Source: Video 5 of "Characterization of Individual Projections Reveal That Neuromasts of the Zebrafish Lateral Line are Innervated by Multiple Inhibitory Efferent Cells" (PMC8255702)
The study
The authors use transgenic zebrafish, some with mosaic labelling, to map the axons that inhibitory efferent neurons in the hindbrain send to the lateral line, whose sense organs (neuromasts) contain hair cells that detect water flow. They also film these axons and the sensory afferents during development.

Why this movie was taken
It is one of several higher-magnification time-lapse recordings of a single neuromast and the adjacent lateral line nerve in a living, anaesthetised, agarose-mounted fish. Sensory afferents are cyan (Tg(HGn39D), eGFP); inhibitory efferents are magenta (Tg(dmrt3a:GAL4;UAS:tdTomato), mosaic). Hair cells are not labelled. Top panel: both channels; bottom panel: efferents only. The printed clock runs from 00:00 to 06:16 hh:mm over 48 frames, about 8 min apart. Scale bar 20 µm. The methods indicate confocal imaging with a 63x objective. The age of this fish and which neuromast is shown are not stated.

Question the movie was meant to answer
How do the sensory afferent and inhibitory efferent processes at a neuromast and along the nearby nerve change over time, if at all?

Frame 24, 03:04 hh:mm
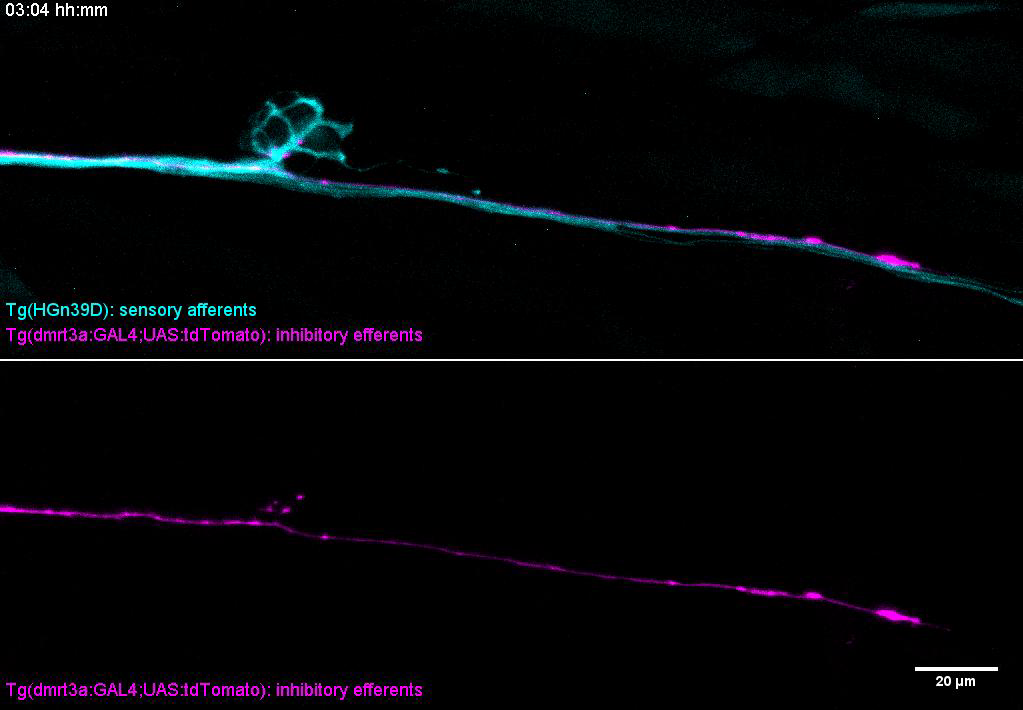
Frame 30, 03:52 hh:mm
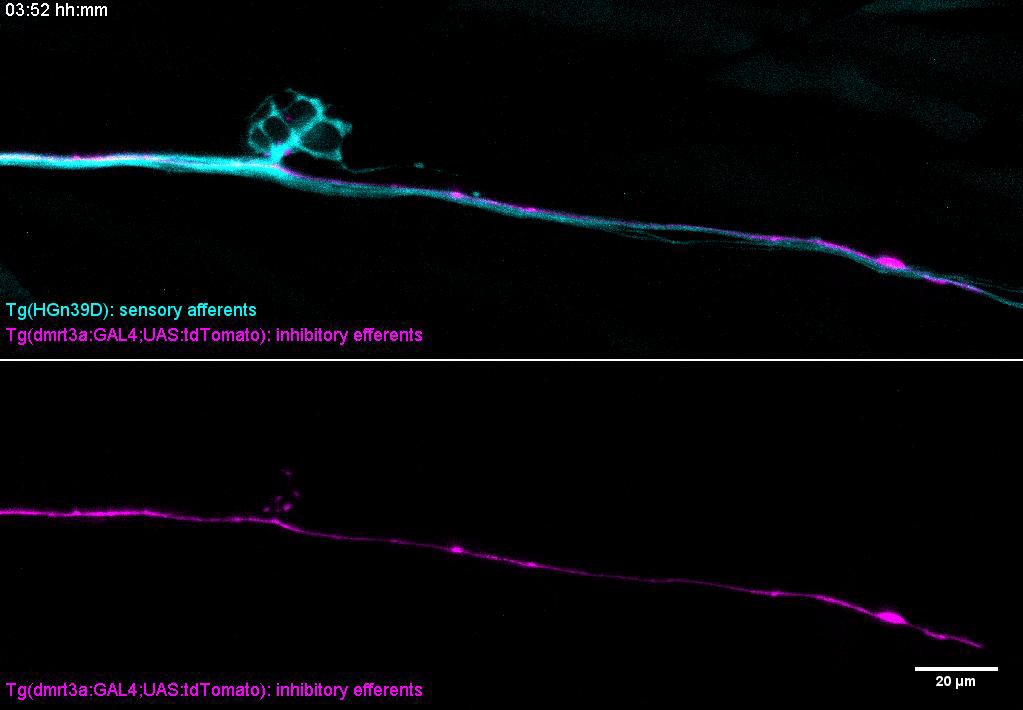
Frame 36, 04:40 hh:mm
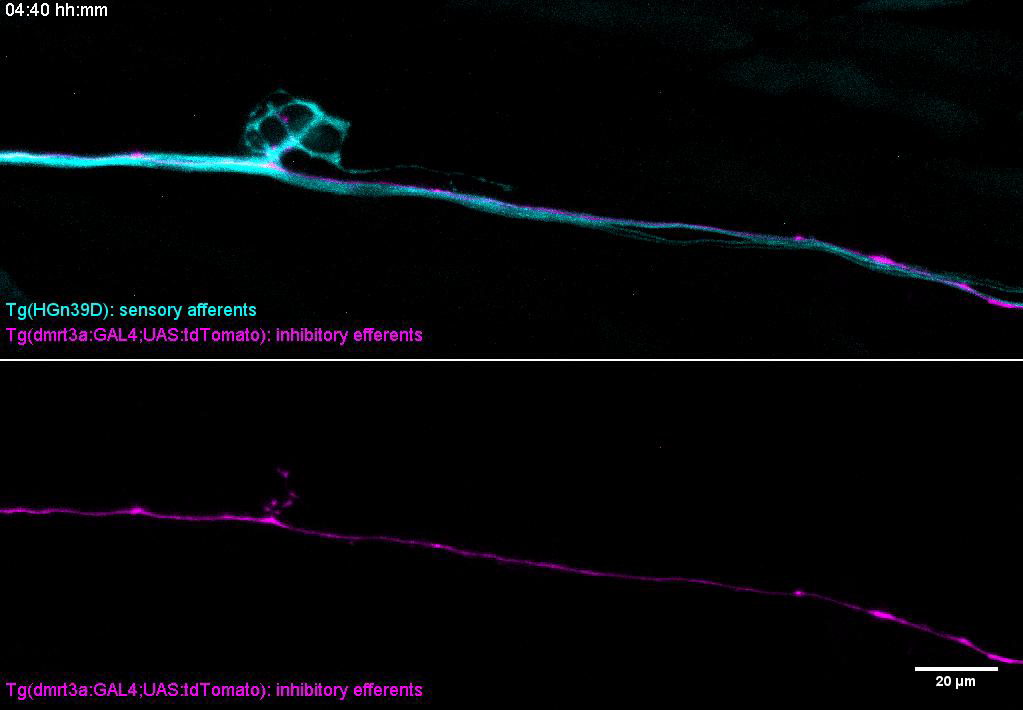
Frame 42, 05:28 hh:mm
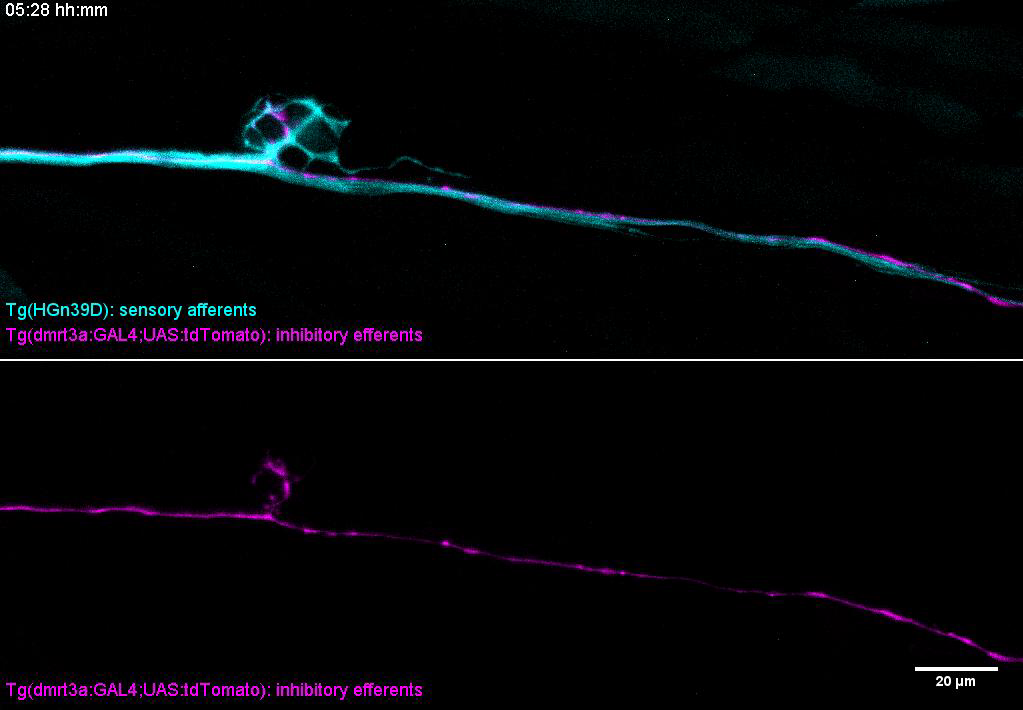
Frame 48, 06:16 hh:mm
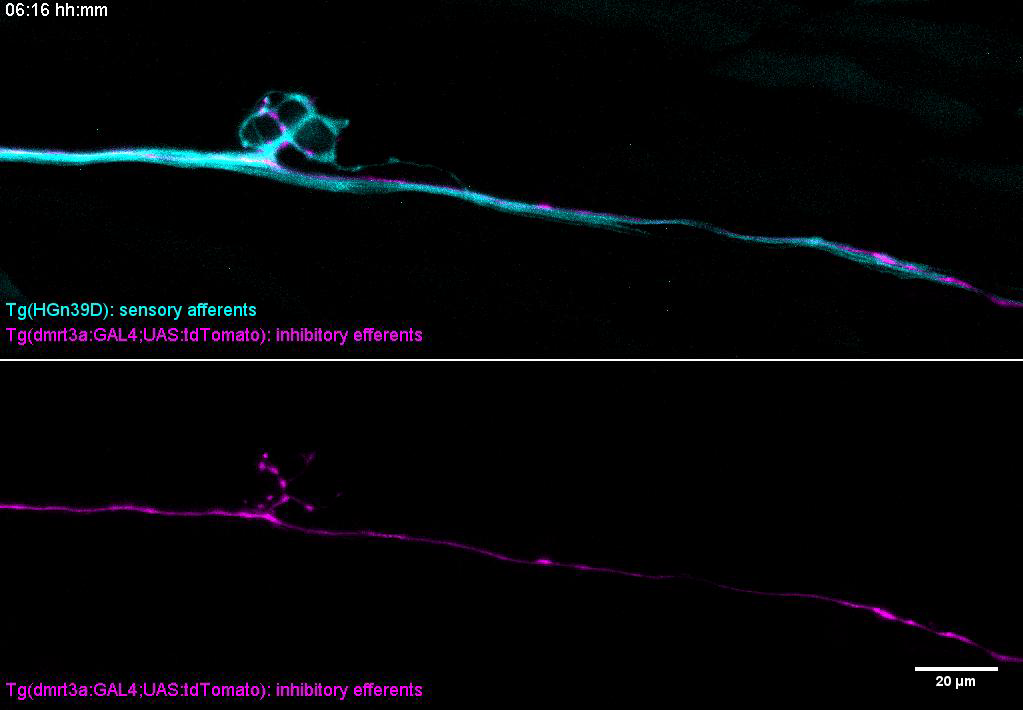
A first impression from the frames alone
A nearly dormant efferent twig re-enters the neuromast hours after the growth cone passed, traces one afferent loop, then partly lets go and branches elsewhere. Seen: two faint deep twig ends are lost by 00:16. The twig then stays a few beads until a deeper bead appears from 03:36. From 04:48 the beads join into a curved process that outlines one afferent loop by 05:28-05:36. From 05:52 the head side of that arc fades while tailward branches appear on other strands. Inference: the collateral forms in two phases (early probe, dormancy, invasion), and the efferent uses existing afferent loops as a scaffold, sampling one hair cell position before redistributing. Later work by the same group reports collaterals appearing after the growth cone passes, so the delay is not new. The early failed twig, the tracing of a single loop and the release are less explained. Some of the change could be tdTomato filling of existing fine processes.

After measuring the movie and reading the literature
Inhibitory nerve twig enters sense organ in stages
In one twig in one living fish, faint inhibitory nerve tips inside a flow-sensing organ disappeared, only beads showed for about three hours, and then signal returned along the same sensory-nerve track, half-circled one loop, lost part of that arc and branched elsewhere; a second nerve fibre may have supplied the new growth.

The cause cannot be tested with this movie: hair cells are unlabelled, nothing was ablated, and labelled efferents cannot be told apart. The sequence below is one twig, in 1 of 4 confocal movies examined.

The efferent growth cone was already about 68 um past the neuromast when filming began. Beads sat on the afferent stem, with faint tips running deeper along the strand between the head-side and middle afferent loops. Within four to six frames the tips vanished: reach fell from 16 to about 10 um and strand signal from 23 to below 2, while the basal beads hardly changed. The nerve varied too, but at f4 it was near its starting value while the strand had more than halved. A display floor or slight focus shift remains possible. For about three hours only beads showed.

At 3:36 a bead appeared on that same strand and reach stepped to 13.5 um. Between 5:04 and 5:44 the strand brightened about fivefold, the process curved over the head-side loop, and two thin branches ran tailward. The head-side end was bright for about two frames and then faded. The distal nerve did not brighten and the afferent loops stayed in view, so gain or focus does not explain this. Two corrections: the loop is only partly outlined, and the tailward branches start before the arc fades.

The interpretation is weaker. Efferent pixels overlap afferent ridges more than moved copies do in f1-5 and f42-45, but mostly not in f28-33, when re-entry begins. Signal inside the loop also rises after f40. Since both fibre types wrap the same hair cells, a shared track does not prove a scaffold. From 2:24 the nerve on the head side became two to three times brighter than beyond the neuromast, gained side protrusions, and looked double at 3:36. This suggests a second efferent, which the paper saw in 2 of 6 recordings. Against that, f1 has a similar ratio, width barely changes and no clean front is seen. Re-entry by the same twig is about even odds.

None of three other movies repeats the full sequence. Video 2 shows beads gradually outlining one loop; Video 3 a late collateral; Video 4 neither.

The nearest paper is the source itself: it reports late branching and efferents following afferents, but cites Video 5 only for afferent outgrowths. Figures 3, 5, 6 and 7 do not show the sequence. What is left as new is one example of tip loss, return on the same strand and partial release, close to the familiar pattern of exploratory growth with pruning.

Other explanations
1. A second labelled efferent supplies the late growth (about 0.4). For: proximal/distal nerve ratio 0.8-2.0 in f2-18, 2.4-3.4 in f19-30, 1.3-2.7 afterwards; side protrusions at f26-27; a double line beside the branch point at f28, the frame of return. The paper saw a second efferent in 2 of 6 recordings and several efferents per neuromast. Against: f1 ratio is already 2.7; part of the rise is distal dimming; there is no clean moving front; mean width barely changes (about 4.2 to 4.5-5.1 px); bulk transport in one axon could look the same.
2. tdTomato filling of existing processes (about 0.15 as main cause of the late change). For: strand signal keeps rising after the tip is in place. Against: end points advance and one segment disappears.
3. Early loss is dimming below the black display floor or a small focus shift (about 0.25 for that part). For: faint gradual fade, early sample drift. Against: nerve still 656 at f4, beads stable.
4. Focus or drift for the late growth (0.05 or less): afferent loops stay visible.
5. Efferent follows hair cells rather than afferents: cannot be separated; hair cells unlabelled.

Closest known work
Nearest: PMC8255702 (passages and four figures opened). Same: late collaterals, efferents following afferents, several efferents per neuromast. Left as new: one twig's loss of tips, return on the same strand and partial release.
PMC13061224 (passages opened): repeats the late collaterals and proposes Artemin as attractant; no such dynamics in the passages read.
PMC11318972 (passages opened): lateral line sensory arbors form loops and bare terminals and reorganise, with neurites extending and retracting; afferents, not efferents.
PMC5997450 (passages opened): electron microscopy; efferents contact hair cells, and an efferent terminal shares a perisynaptic compartment with afferents; static.
PMC8545859 (passages opened): review of the efferent synapse; none of this found in the passages read.
PMC3549987 and PMC3990184 (search openings only, not opened): collateral branching, and excess branch growth then pruning, in other neurons.

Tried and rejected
Global gain, background or focus change: rejected for the late growth. Full loop encirclement: rejected, only part is outlined. Release strictly before tailward branching: rejected, they overlap. Scaffold guidance: not established; overlap weak at f28-33 and the co-location is ambiguous. f46-48 of that test have only 19-51 valid placements (p 0.043, 0.020, 0.158) and are not used.

Nerve kymographs in checks used a wrong crop or guide and are not used. A check replaces them, though its guide misses the nerve near the branch point late on, and early tip readings of about 176 um are stray pixels. Video 2 crops in checks cut off the arbor and were replaced by a check. All tool calls are used, so no further test could be run.

